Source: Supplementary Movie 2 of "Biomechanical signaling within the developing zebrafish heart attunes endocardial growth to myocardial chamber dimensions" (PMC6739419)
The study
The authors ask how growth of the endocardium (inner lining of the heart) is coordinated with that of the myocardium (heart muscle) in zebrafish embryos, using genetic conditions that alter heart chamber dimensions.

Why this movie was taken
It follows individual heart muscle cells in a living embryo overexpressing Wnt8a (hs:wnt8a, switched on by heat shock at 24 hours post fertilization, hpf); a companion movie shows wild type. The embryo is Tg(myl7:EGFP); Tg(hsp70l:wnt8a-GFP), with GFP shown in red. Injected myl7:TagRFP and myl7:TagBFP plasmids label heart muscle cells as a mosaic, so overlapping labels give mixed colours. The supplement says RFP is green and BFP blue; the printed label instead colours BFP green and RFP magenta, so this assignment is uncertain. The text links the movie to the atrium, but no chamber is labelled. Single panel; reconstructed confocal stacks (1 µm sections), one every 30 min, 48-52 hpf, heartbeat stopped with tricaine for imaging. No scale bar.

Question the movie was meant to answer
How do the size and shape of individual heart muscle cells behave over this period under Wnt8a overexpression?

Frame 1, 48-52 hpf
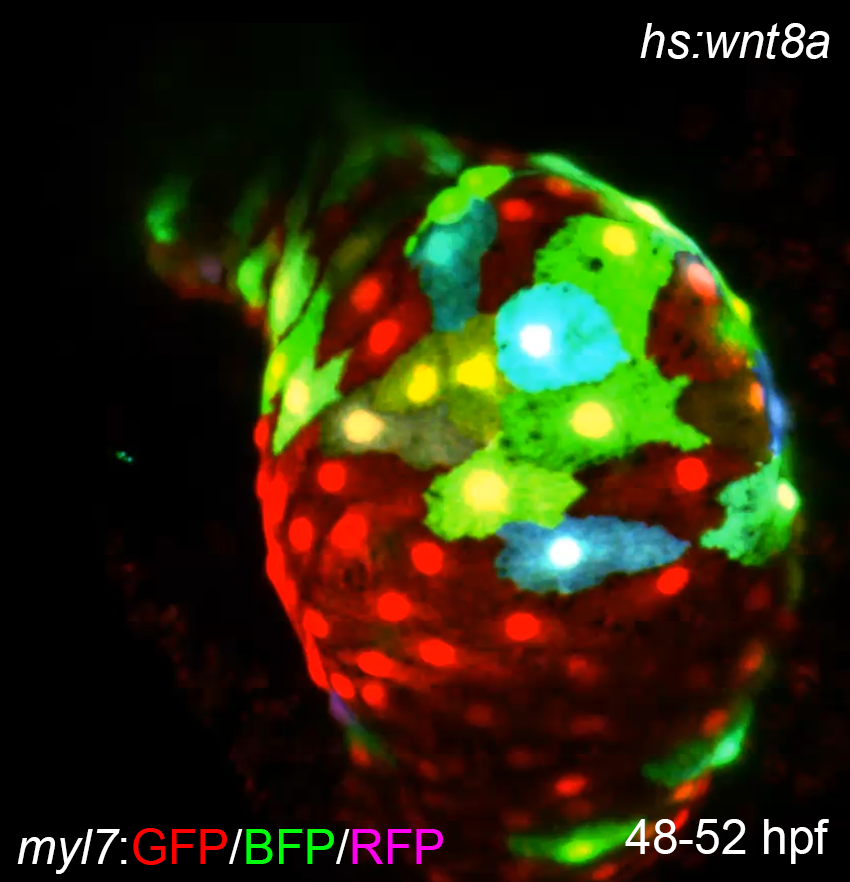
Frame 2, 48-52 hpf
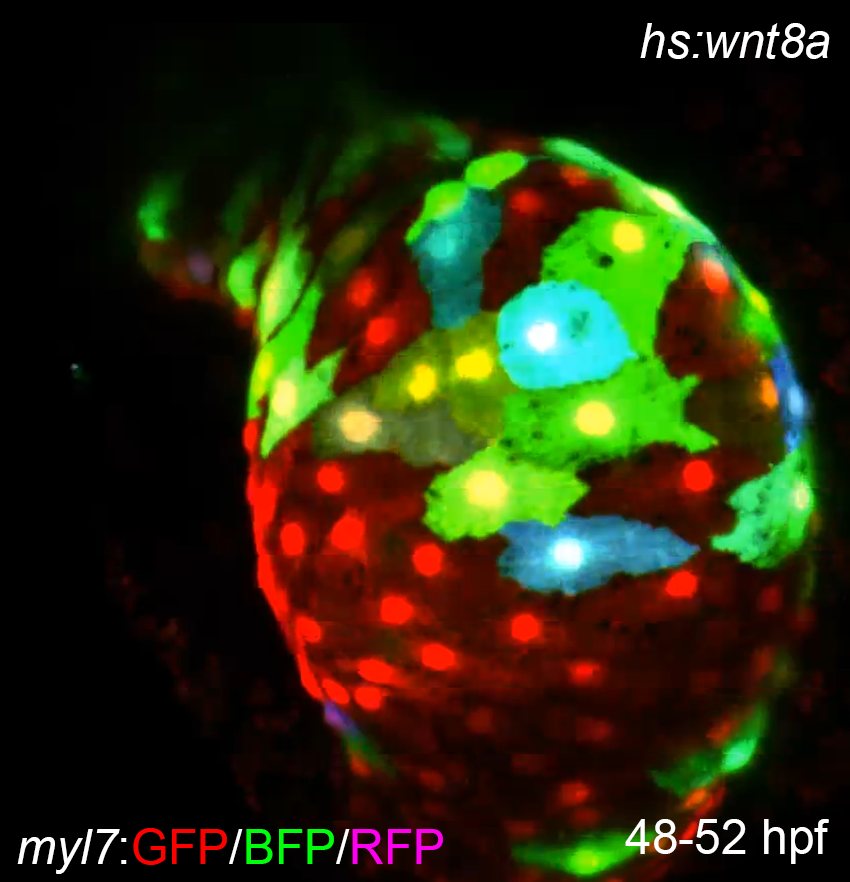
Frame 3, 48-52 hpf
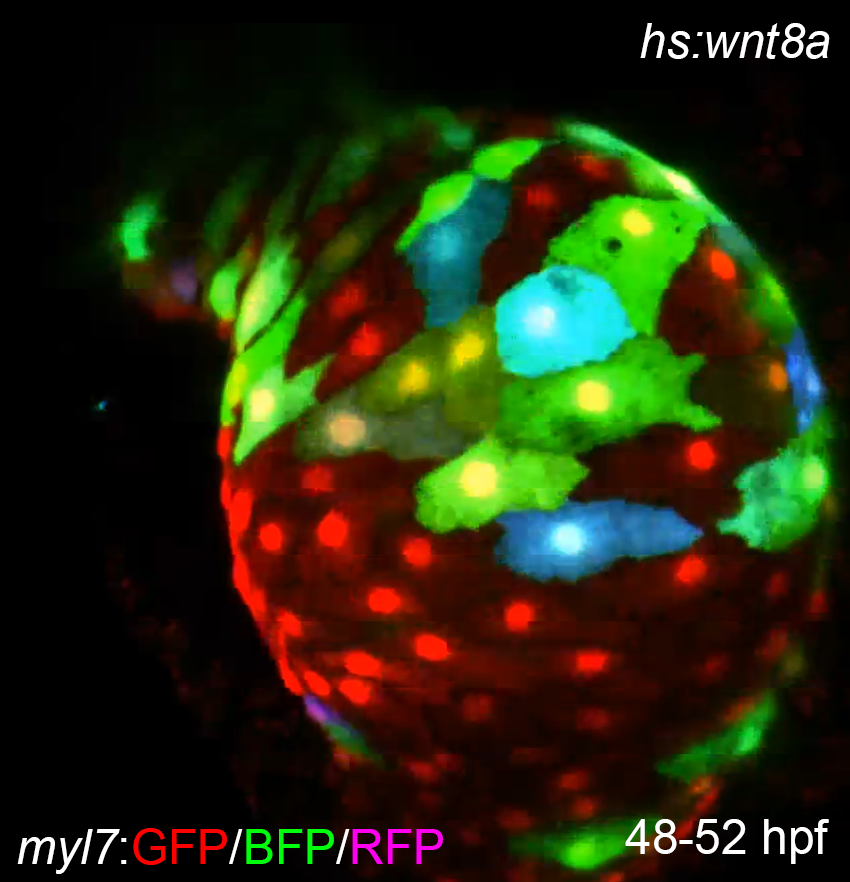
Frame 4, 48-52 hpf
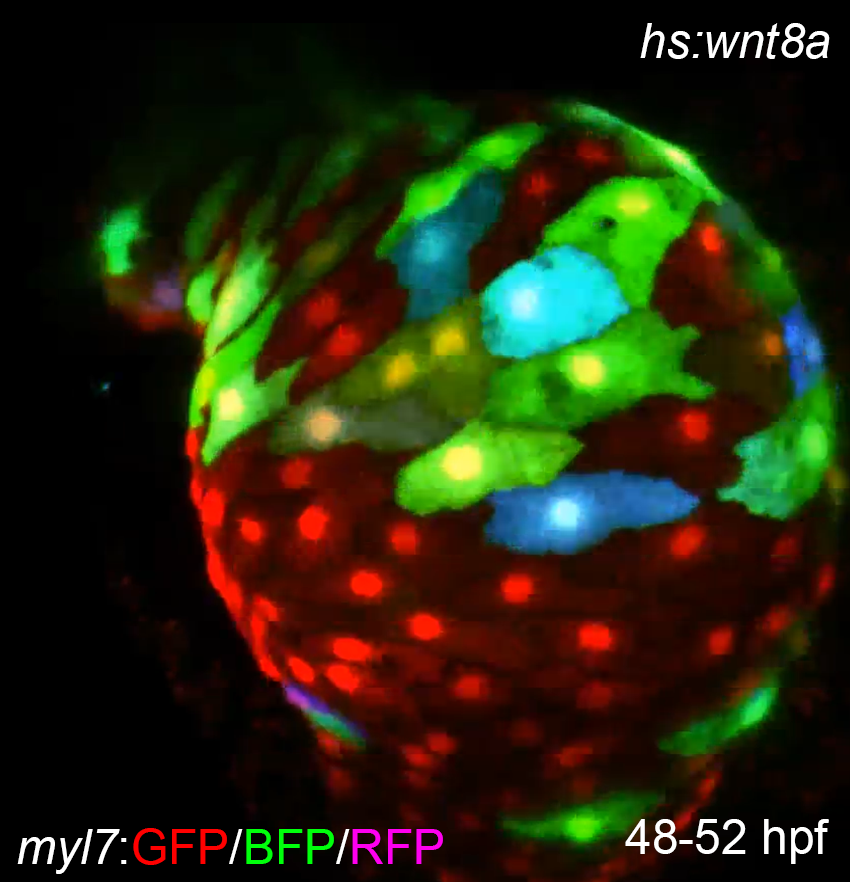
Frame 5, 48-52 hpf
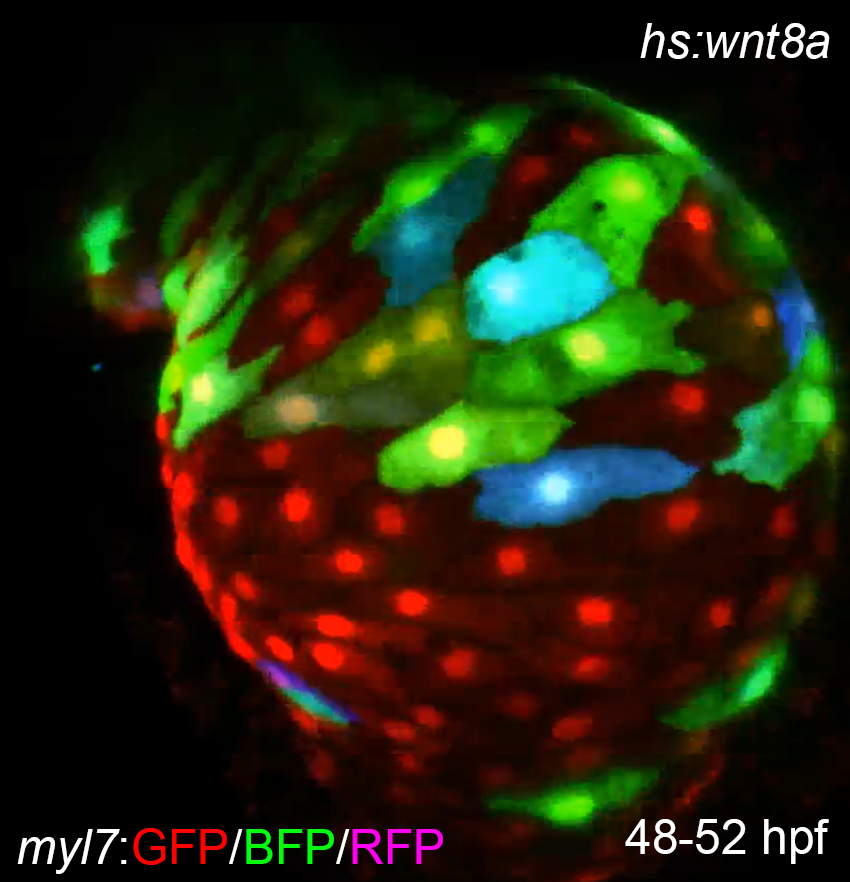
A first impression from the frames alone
The wall shears as it widens: lines across the chamber tilt, lines along it do not. Seen, by rough estimate: lines joining nuclei across the chamber (pale to broad jagged, spiky to far-flank cell) tilt by about 12-15 degrees in the same sense. Lines running along it (compact or upper broad cell to the lowest elongated cell) turn by only a couple of degrees. Elongated cells tilt with the crosswise lines. Rigid in-plane rotation would turn both sets equally, so the notes' drift and turn do not fully describe the motion. Inference: the wall may undergo a handed shear or torsion, perhaps related to chamber remodelling. Rotation of a curved surface out of the plane could mimic part of it.

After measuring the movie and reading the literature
Wnt8a heart chamber face widens while slowly turning
In one zebrafish embryo making extra Wnt8a, the visible face of the heart chamber widened by about a fifth and turned about 6 degrees, so many crosswise lines tilted more than lengthwise ones; a true handed twist of the wall is not shown.

Two limits come first. The movie is a flat projection of one Wnt8a embryo, so the tests that would decide between shear and roll (surface strain from the stacks, repeat embryos, reversed looping) cannot be run. The only comparison, one wild-type heart, shows an angle change of opposite sign.

The reader's named lines behave as described: crosswise ones turned 11-13 degrees, lengthwise ones between -3 and +2. Tracks of 33 nuclei were checked by a second method; 32 ended in the same place. As a statement about the whole face it is too strong. Among central pairs, crosswise lines turned a median 8.3 degrees and lengthwise 3.7, but 21 of 54 lengthwise pairs turned more than 6.

What is clearest is widening: 38 of 42 crosswise pairs grew by over 10%, against 10 of 54 lengthwise. Overall, the face turned 6.4 degrees and stretched 1.23-fold along an axis tilted 10 degrees, with almost no change at right angles. Such a stretch pulls crosswise lines with the turn and lengthwise lines against it. In-plane rigid rotation alone is rejected, as the reader said.

Handed shear is not established. The angle lost is 3.8 or 6.5 degrees depending on the axis chosen, and zero along the stretch axis; the inflow end is cropped, so the true axis is unknown. Locally the sign is positive in only 19 of 30 triangles. On an assumed ellipsoid, tilted growth without explicit shear predicts 25 of 31 left-out nuclei better than equal growth with 3D rotation, but beats explicit shear, or untilted growth, in only 16 of 31. Those finer alternatives remain open, and roll surely contributes.

In wild type, left-edge cells roll into view and the face narrows to about 0.77. That is weak evidence, since genotype and roll differ, but it does not support a common twist.

Seen: widening, turning, and uneven tilting in one embryo. Untested: cause. Most change falls in frames 2-5 and then levels off, which would suit passive distension or settling under tricaine as well as growth (inference).

The source reports no strain or torsion in the parts read; Supplementary Fig. 3, its nearest figure, could be read only as a legend. Nearest known is tracked chamber twisting at 28-38 hpf, then atrial shortening and rounding from 48 hpf. What is left is one more instance of anisotropic chamber remodelling, over-read as torsion.

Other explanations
1. Genuine handed shear or torsion. For: angle change positive globally and in all four half-fields at -8 deg axes (11.4, 7.3, 7.1, 4.9 deg); explicit shear fits as well as tilted growth. Against: positive in just 19 of 30 local triangles with image axes (21 of 30 at -8 deg); three of four half-field CIs include zero for image axes; WT, also ventricle-left, gives -6.5 (-13.1 to -0.2) or, without left-edge nuclei, -6.1 (-21.5 to 1.2). Untestable without depth. Probability 0.12.
2. Equal growth plus rigid 3D rotation (projection only). Against: better in only 6 of 31 left-out nuclei; predicts +2.9 where pale-jagged turned 12.7 and +4.8 where upper-blue turned -2.7. For: surface shape and depth were assumed, not measured, and roll is visible, so a differently shaped or deforming surface could do more. Probability 0.18; partial contribution likely.
3. In-plane rotation with isotropic scaling: rms 22.9 vs 14.9 px. Probability 0.02.
4. Tracking, focus or video artefact: 32 of 33 tracks re-confirmed; dimming and falling saturation, 3.1% to 1.2%, cannot shift centroids coherently. Probability 0.03.
Cause of the widening, untested: growth, passive distension under tricaine, or settling in agarose; the frame 2-5 burst and plateau would suit the last two.

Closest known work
NEAREST: PMC8354640 (passages opened): single-cell tracks, contractions suppressed, about 28-38 hpf; atrium and ventricle rotate oppositely and twist the heart tube. Same: tracked cardiomyocytes, chamber rotation, torsion. Different: earlier, 3D, no Wnt8a, rotation not in-plane strain.
PMC11778784 morphoHeart (passages opened): from 48 to 74 hpf the atrium shortens, deepens and rounds, its position relatively static while the ventricle rotates. Same: direction-dependent atrial shape change overlapping this window. Different: populations at fixed stages, chamber-level, no Wnt8a.
PMC5986786 (passages opened): neighbour exchange and PCP in chamber remodelling, mainly ventricle.
PMC11408654 (passages opened): atrial cells elongate along the heart's long axis from 76 hpf; later and other axis.
PMC13391082 (abstract opening only): strain maps of mouse heart-tube formation.
LEFT AS NEW: in one Wnt8a embryo, a projected cell-by-cell estimate of mostly crosswise widening over 48-52 hpf.

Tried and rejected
Automatic linking confused lower rows; replaced by hand anchors, then checked by template matching. Silhouette ellipses were unstable because the top merges with the neck and the bottom is cropped, so no anatomical axis was fixed. Ellipsoid depth is assumed, tried three ways; with the shallow one, equal growth needed an implausible 39-44 deg roll and fitted worse. n11 and n32 near the neck were left out of the fits; eight edge nuclei were left out of the central set only. WT tracks re-checked: all 18 end within 10 px, and one yellow cell not used in the fit failed. Reading 'compact' as the yellow-green cell gave +19.2 deg to the blue cell; the rounded cyan cell fits the description and gives +2.1. If the reader meant the former, that named line contradicts the finding.

